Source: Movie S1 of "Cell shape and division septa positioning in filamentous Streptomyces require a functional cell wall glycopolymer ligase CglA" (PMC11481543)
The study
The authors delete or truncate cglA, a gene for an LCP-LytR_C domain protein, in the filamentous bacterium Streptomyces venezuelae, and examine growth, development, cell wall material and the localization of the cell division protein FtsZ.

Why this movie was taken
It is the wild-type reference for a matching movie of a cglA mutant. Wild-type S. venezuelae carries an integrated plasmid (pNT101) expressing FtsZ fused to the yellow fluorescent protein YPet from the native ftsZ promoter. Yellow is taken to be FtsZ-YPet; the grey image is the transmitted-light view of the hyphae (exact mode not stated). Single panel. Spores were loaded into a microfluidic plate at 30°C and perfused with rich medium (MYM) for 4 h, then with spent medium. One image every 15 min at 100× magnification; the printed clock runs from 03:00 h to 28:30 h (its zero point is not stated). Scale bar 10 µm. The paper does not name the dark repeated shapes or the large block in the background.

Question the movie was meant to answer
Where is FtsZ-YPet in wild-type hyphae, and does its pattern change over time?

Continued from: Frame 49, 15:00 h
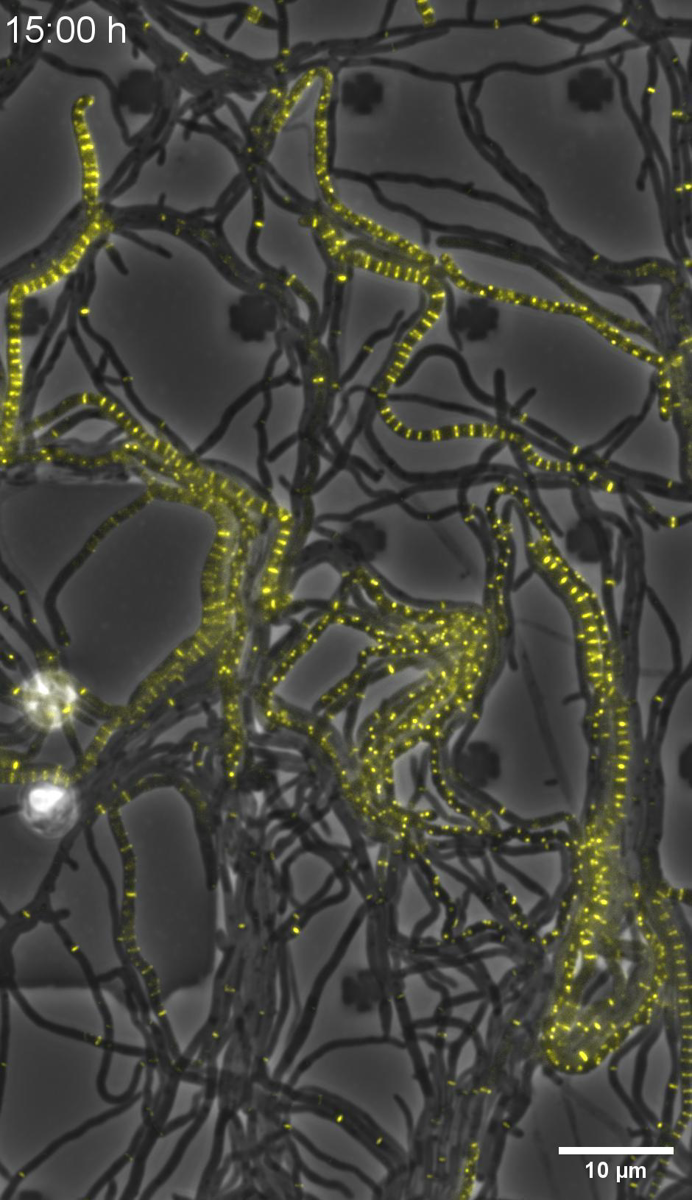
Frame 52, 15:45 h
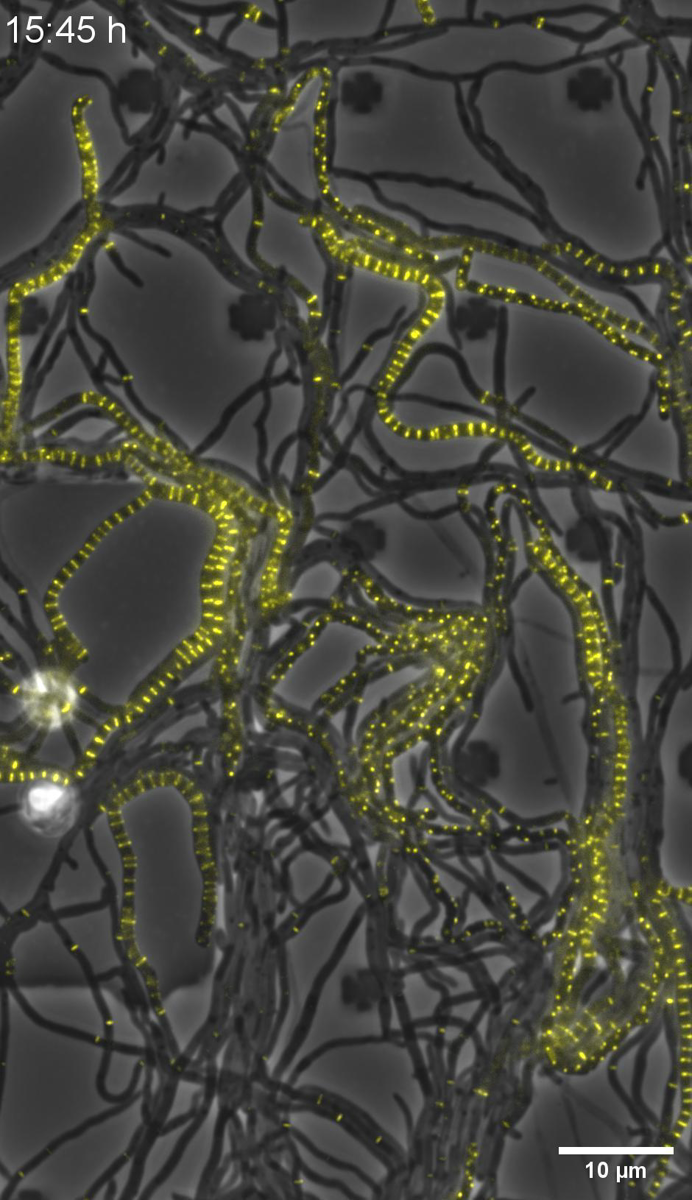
The hyphae beside the block now show the whole transition from scattered FtsZ to ordered rings. At 15:00 h the thick side hypha holds fine, crowded and uneven FtsZ-YPet bands over diffuse signal; by 15:45 h it has fewer, sharper, bright full-width rungs. Neighbouring polymers have probably merged or lost subunits to stronger sites, although overlapping older hyphae could exaggerate the early crowding.

The block-side branch advances only about 1.5 µm by 15:15 h, then stops as rungs sharpen to nearly its tip. The arched hypha below adds roughly 5 µm while its ladder spreads down the growing arm, again showing that commitment and tip growth overlap briefly. WhiA also represses the tip-growth gene filP [PMC3781837], one way to link the two.

A fine ladder also appears alongside the upper hypha. Meanwhile that hypha's maturing chain folds sharply from 15:15 h where a growing, unladdered tip lies against it, and by 15:30-15:45 h an end piece about 4 µm long is offset from the rest. A septal junction has probably weakened or broken there, though spores remain unresolved. Rungs in the short segment at the block's corner and the hairpin's neighbours shrink, consistent with constriction.

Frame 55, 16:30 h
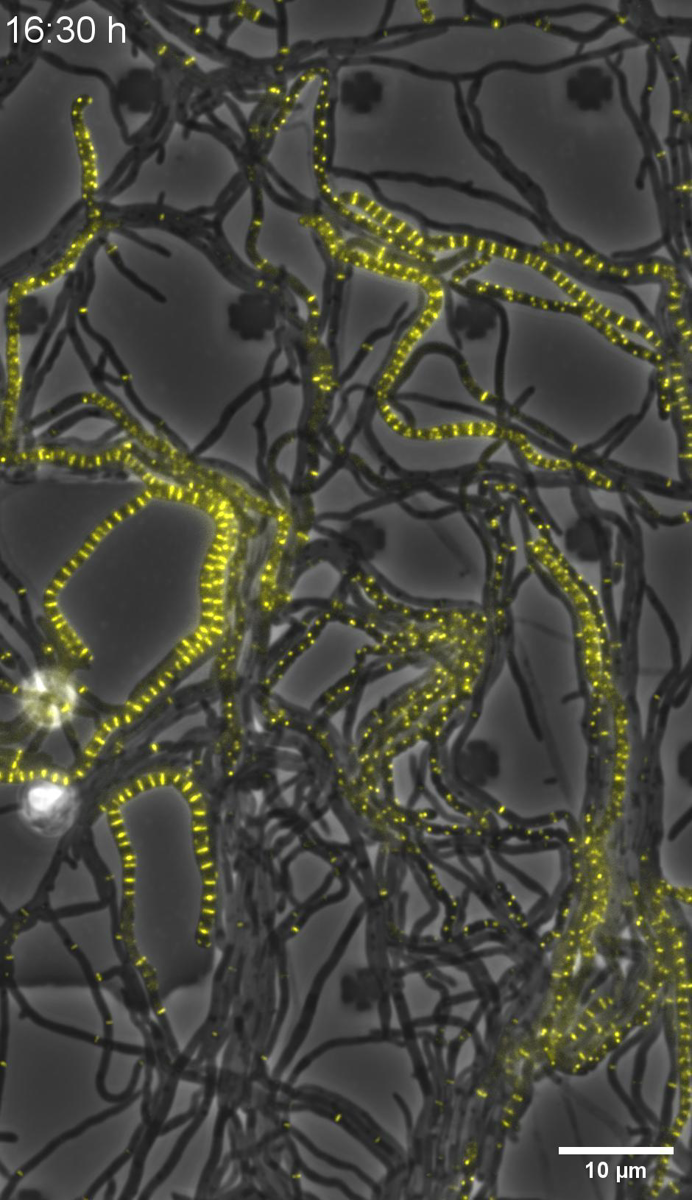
The arched hypha below the block now completes ring assembly, and its growth has ended. Its fine FtsZ-YPet bands over diffuse signal at 15:45 h become a clean ladder by 16:00 h, then brighten by 16:15 h and hold through 16:30 h. The growing arm's end no longer advances, again fitting a handover from apical growth to septation.

The fine ladder beside the upper hypha follows the same course, its rungs strengthening nearly together along a long stretch. The bundle linking the upper network to the block gains close-set bands by 16:30 h, probably another commitment.

The upper-left hypha has moved on: its rungs shrink to midline spots at similar spacing, roughly two hours after its ladder formed, consistent with constriction. The block-side hyphae still hold broad rings at fixed positions. Central dots persist but many are smaller or dimmer, suggesting slow, uneven disassembly. The folded upper chain has come apart: by 16:00-16:30 h a clear gap separates its short end piece from the rest, and the piece swings away. So at least one junction between prespores can break less than three hours after the rings became spots, perhaps helped by hyphae growing through.

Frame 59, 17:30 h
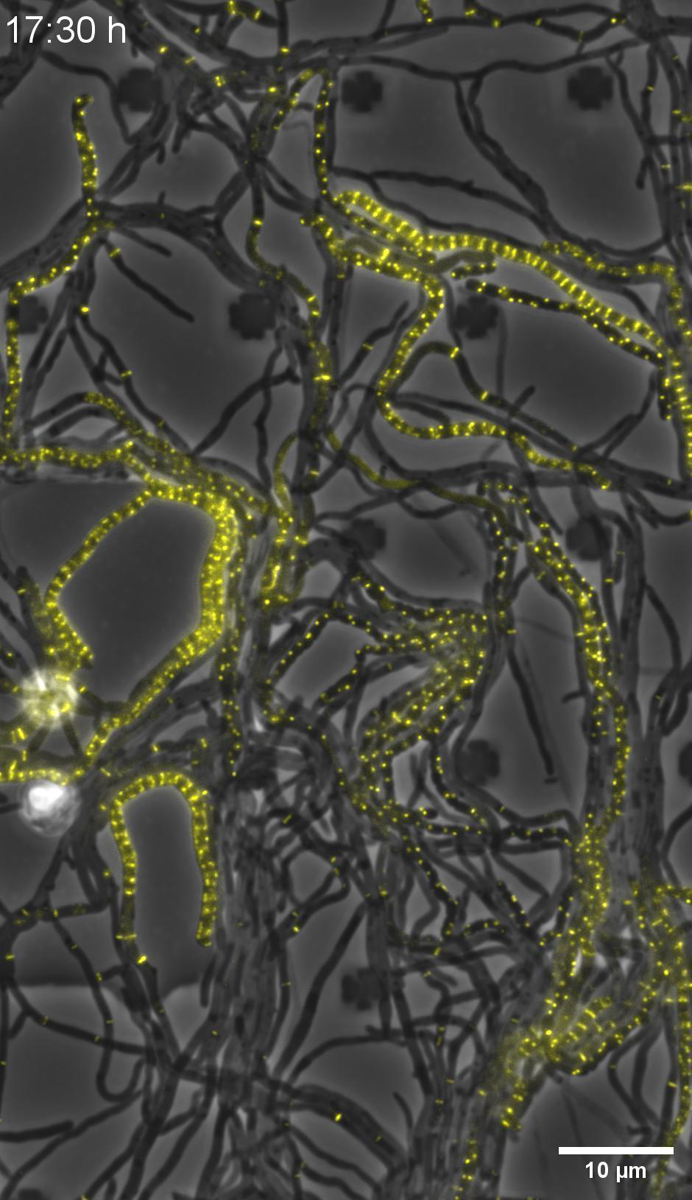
The block-side hyphae have moved into constriction. Their FtsZ-YPet rungs still span most of the hyphal width at 16:45 h, shorten through 17:00-17:15 h and are compact midline spots at 17:30 h, with spacing largely unchanged. As the spots shrink, haze fills the hypha between them. It also appears in the exposed arched hypha below the block, where overlap cannot explain it, so the earlier idea that closing rings release FtsZ into the cytoplasm gains support. Both reach this stage about 1.5 h after their sharp ladders formed, somewhat faster than the roughly two hours seen higher up.

The ladder beside the upper hypha peaks near 17:15 h and begins to shorten by 17:30 h, while the curved hypha's rungs are mostly spots.

A winding hypha between the upper network and the right-hand bundle fails. From 16:45 h it gathers uneven FtsZ signal and a few bands, but at 17:30 h it abruptly narrows from about 1.4 to 0.8 µm and the bands dissolve into uniform signal. This looks like lost turgor in a dying compartment rather than the accumulation phase before ring assembly. Two unladdered branches, at upper left and right of centre, still extend, the upper-left one by about 3 µm.

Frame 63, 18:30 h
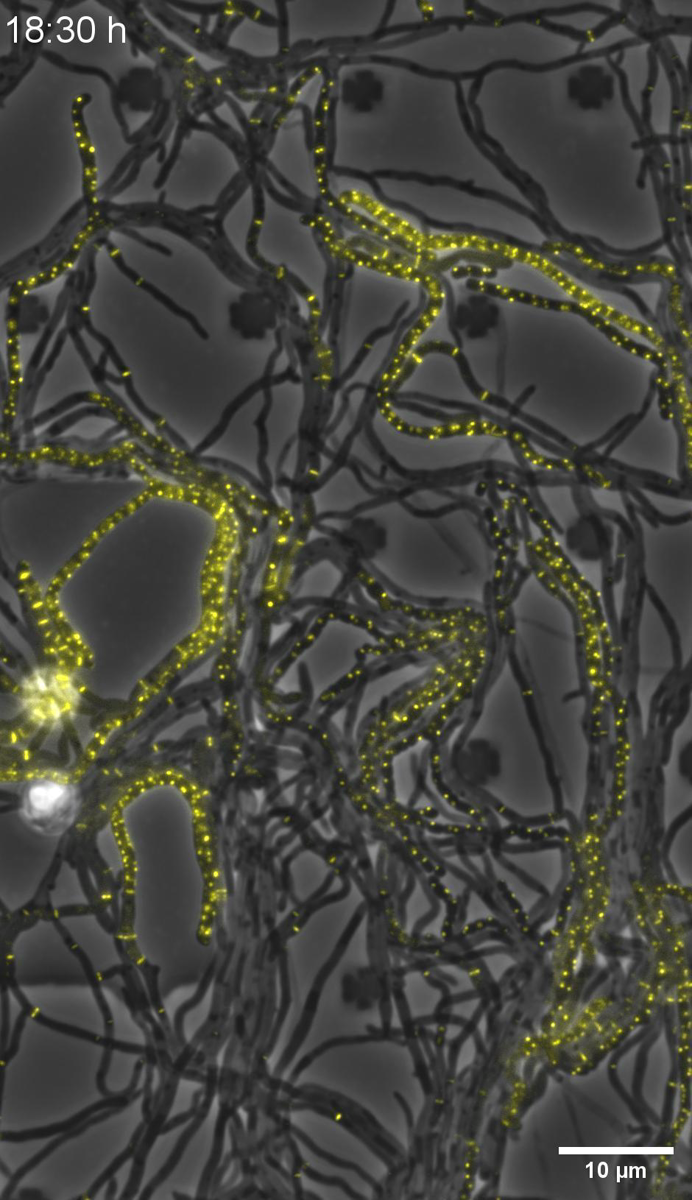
The upper ladder now moves into constriction. Its broad FtsZ-YPet rungs shorten gradually from about 17:45 h and are mostly compact midline spots by 18:30 h, with spacing largely kept. Block-side and arched hyphae are a step ahead: their spots shrink further and the haze between them begins to fall, so FtsZ freed from closing rings is probably degraded or diluted rather than reused.

The collapsed winding hypha empties. Its uniform signal is gone within 15-30 min and the filament itself turns pale by 18:00 h, so the whole cytoplasm has probably leaked out, not FtsZ alone. The bundle linking the upper network to the block also loses its close-set bands without a ladder. Beside the block, where a ladder stood at 15:00 h, uneven spots and a lengthwise streak remain, perhaps misassembled FtsZ or overlapping hyphae.

By contrast, a short hypha near the bright body gains strong full-width rungs by 18:15 h, so commitment continues locally. The upper-left vegetative branch adds about 2 µm and by 18:30 h places a narrow FtsZ ring well behind its tip, probably at a cross-wall.

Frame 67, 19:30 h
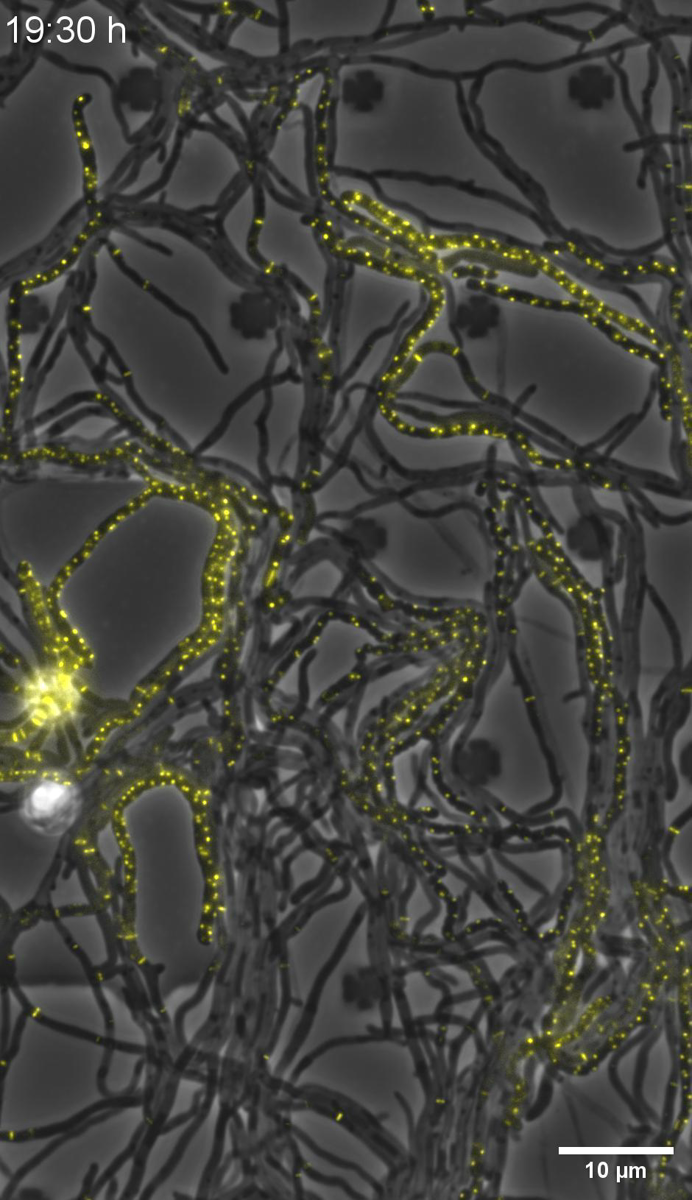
The system is mostly finishing septation, with little new commitment. In the block-side, arched and upper hyphae, FtsZ-YPet spots stay on the midline at nearly the same spacing while the haze between them falls, making each spot stand out. This fits late ring closure, with the freed pool degraded or diluted, although bleaching could contribute. The spots outlast the haze, so a remnant of FtsZ probably lingers at nearly closed septa. Separate spores are still not resolved.

The short hypha near the bright body follows: its strong, full-width rungs shorten and dim by 19:15-19:30 h. Beside the block, the diffuse signal around the lengthwise streak fades while the streak itself persists. This favours a stable FtsZ structure left among formerly laddered hyphae over passing overlap. To the left of the arch, a hypha gains weak signal and a few bands, perhaps a late commitment.

The upper-left vegetative branch accelerates, adding about 3.5 µm with its single ring but no ladder, so its compartment still sustains apical growth.

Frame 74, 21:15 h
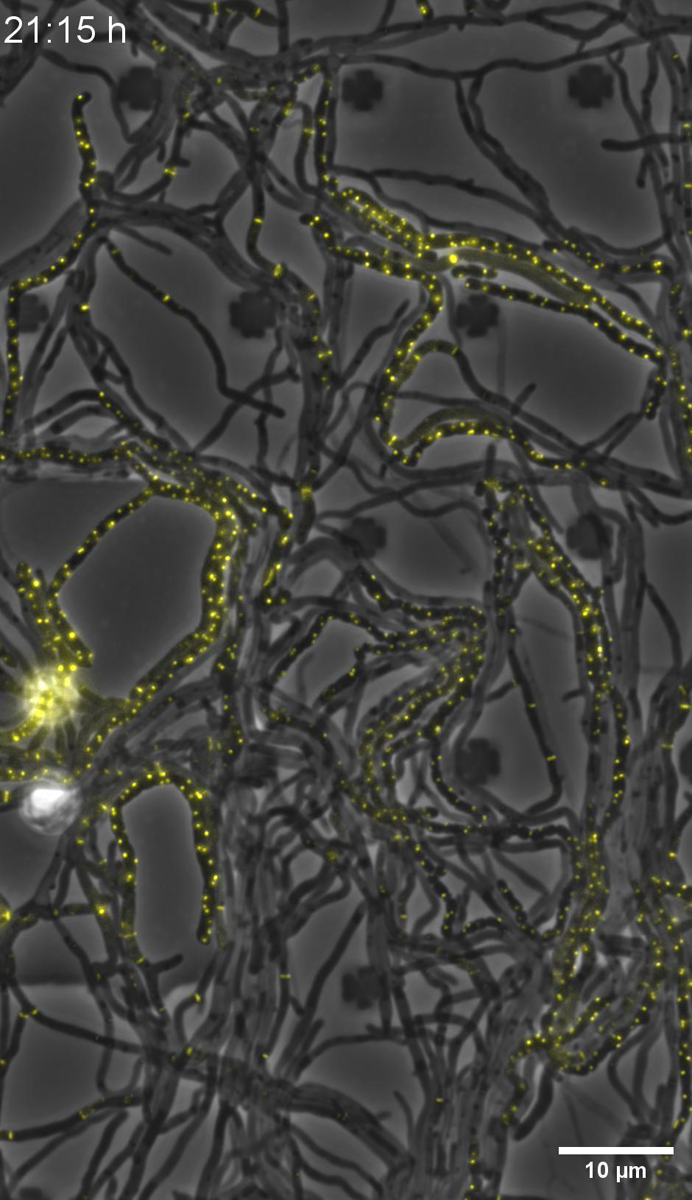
The sporulating hyphae are mostly in the last phase of septation and commit few new compartments. FtsZ-YPet spots in the arched, block-side and upper hyphae stay near the midline at similar spacing, while many get smaller or dimmer and the haze between them falls further. The darker stretches between spots are probably prespore compartments, though single separated spores are still not resolved.

The curved hypha breaks at its bend. By 20:00 h an unladdered hypha has pressed into the inner side of the curve, and by 20:15 h the lower arm has its own free end, clear of the upper arm. After the upper chain, this is the second chain to part where a growing neighbour pushes on it, so mature septa probably make chains fragile and growth within the mycelium may supply the force.

The upper-left branch adds roughly 7 µm and keeps its FtsZ-YPet ring well behind the tip, now brighter, so growth and ordinary septation continue there. A short branch also extends below the arch. The hypha to the arch's left makes only scattered spots, weakening the late-commitment guess; the block-side lengthwise streak persists.

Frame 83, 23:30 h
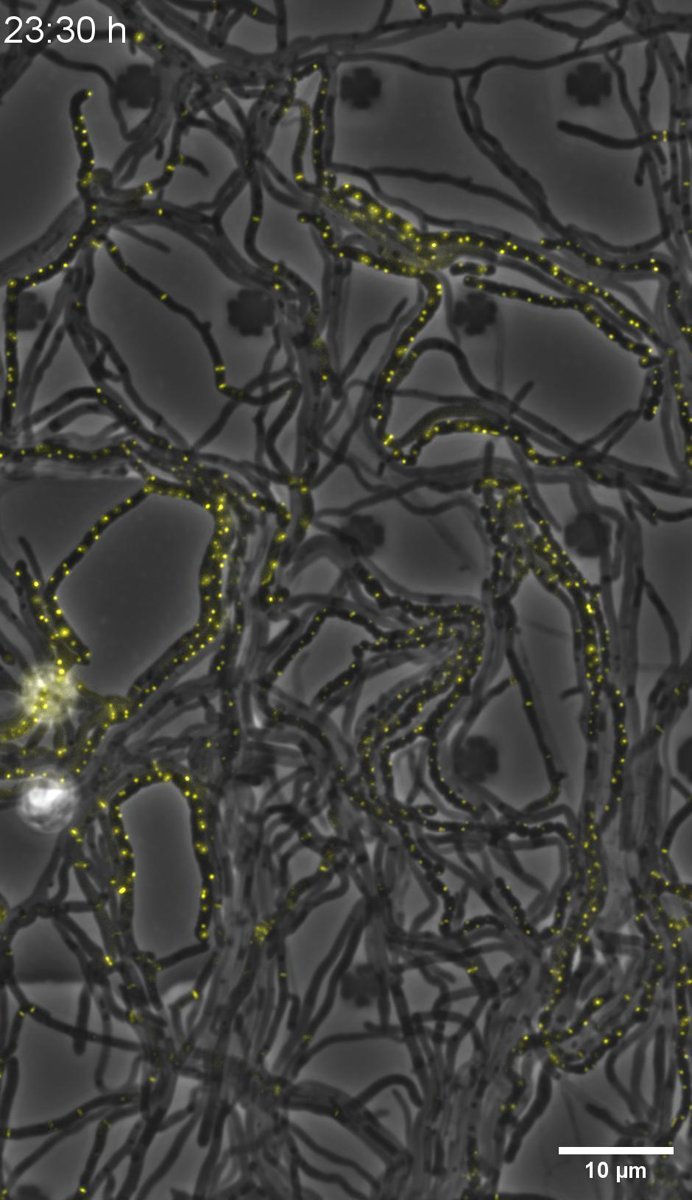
The sporulating chains are slowly completing septation, while the remaining vegetative compartments keep growing. In the arched, block-side and upper hyphae, most FtsZ-YPet spots hold their midline positions but shrink or dim. Final ring disassembly is therefore slow and uneven, unlike the roughly one-hour assembly. A short unladdered bend above the curved hypha is different: it loses most of its few full-width bands and the diffuse signal between them, probably as vegetative cross-wall rings disassemble. Dark prespore units look more beaded in the lower upper-right chain, perhaps as walls round up, though detached spores are not clear.

The diffuse signal within the upper bundle disappears over one stretch without leaving a ladder, and the hypha there becomes thin, so leakage from a dying compartment is likely. Right of the arch, faint irregular signal appears around 22:30 h but leaves only local patches, perhaps failed ring assembly.

The upper-left branch reaches the central bundle and carries new bands near a sharp bend, probably vegetative cross-walls. A free tip at upper right adds about 4 µm, and the branch below the arch about 2-3 µm. Spent medium still has not stopped apical growth.

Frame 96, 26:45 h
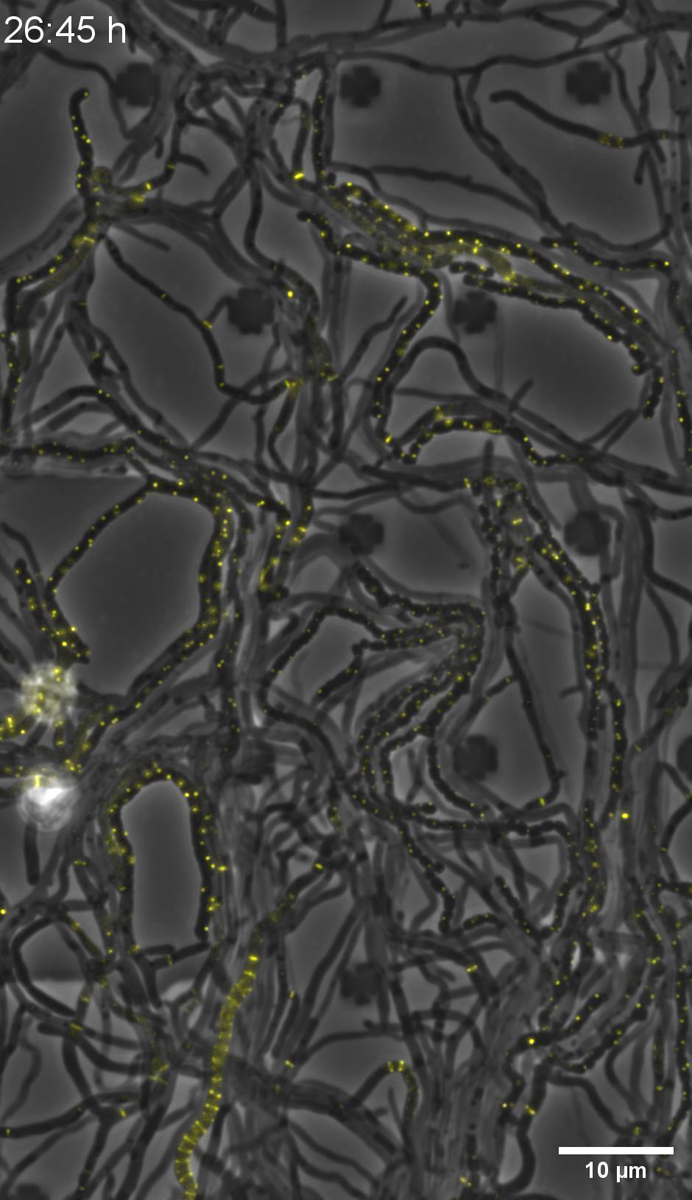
A new compartment commits to sporulation very late, in a long hypha right of and below the arch. The irregular FtsZ-YPet patch there at 23:30 h is crosshatched at 24:00 h and resolves into two sharp rings by 24:30 h. This corrects the failed-assembly guess: scattered polymers probably condensed into rings that may form a cross-wall. Just below the rings, diffuse signal rises from about 24:00-24:30 h, extends downward, and by 26:45 h fills over 20 µm with close, still uneven bands. Signal above stays much weaker, again suggesting a compartment boundary. Ordering here takes over two hours, slower than earlier, perhaps because nutrients are scarcer.

Older chains keep losing or dimming their midline spots, and units in the central and upper-right chains look more beaded, consistent with spore walls rounding up, although detached spores are not evident. The upper-right vegetative tip adds roughly 6 µm and branches left of the arch also lengthen, so growth still coexists with sporulation.

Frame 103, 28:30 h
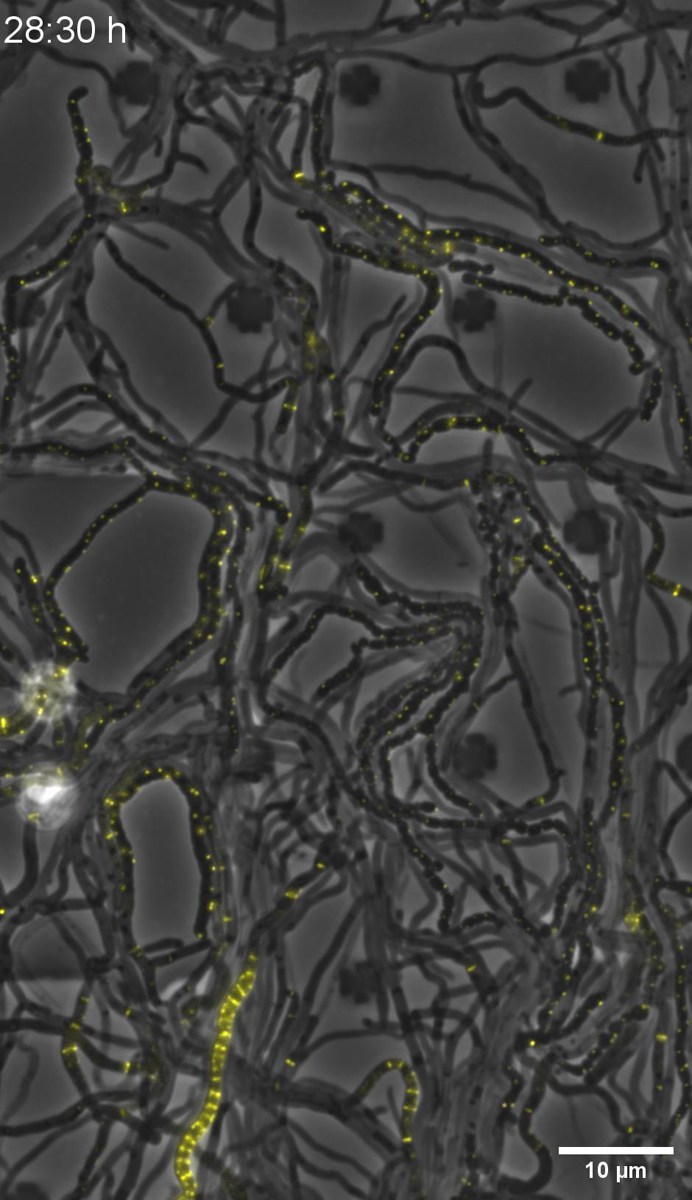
The late compartment now assembles its sporulation ladder. Its uneven FtsZ-YPet bands sharpen into bright rungs by 27:15-27:30 h, spaced about 1.2 ± 0.3 µm, much like the earlier ladders, although haze persists between them. After 27:45 h the rungs dim slightly as the haze rises, as in the arched ladder shortly before its rings shortened. No rung clearly shortens yet, so constriction has not visibly begun, and the upper end stays sharply bounded.

Vegetative division continues alongside. In the upper-right growing hypha, a ring present until 26:30 h gives way to a crosshatched FtsZ patch, which condenses by 27:00 h into a new sharp band about 2 µm nearer the tip, probably the next cross-wall site. The tip adds about 2 µm. The hooked hypha at lower right and hyphae left of the arch also gain bands, either cross-walls or early commitment. A diffuse-signal hypha beside the upper-right chain pales by 27:15 h, probably another lysis.

Older chains keep losing midline spots. The upper-right chain breaks again by 27:45 h and lies in short beaded pieces, the best hint yet of separating spores, although free single spores are not clear. Sporulation therefore ends the movie as it began: asynchronously, compartment by compartment.

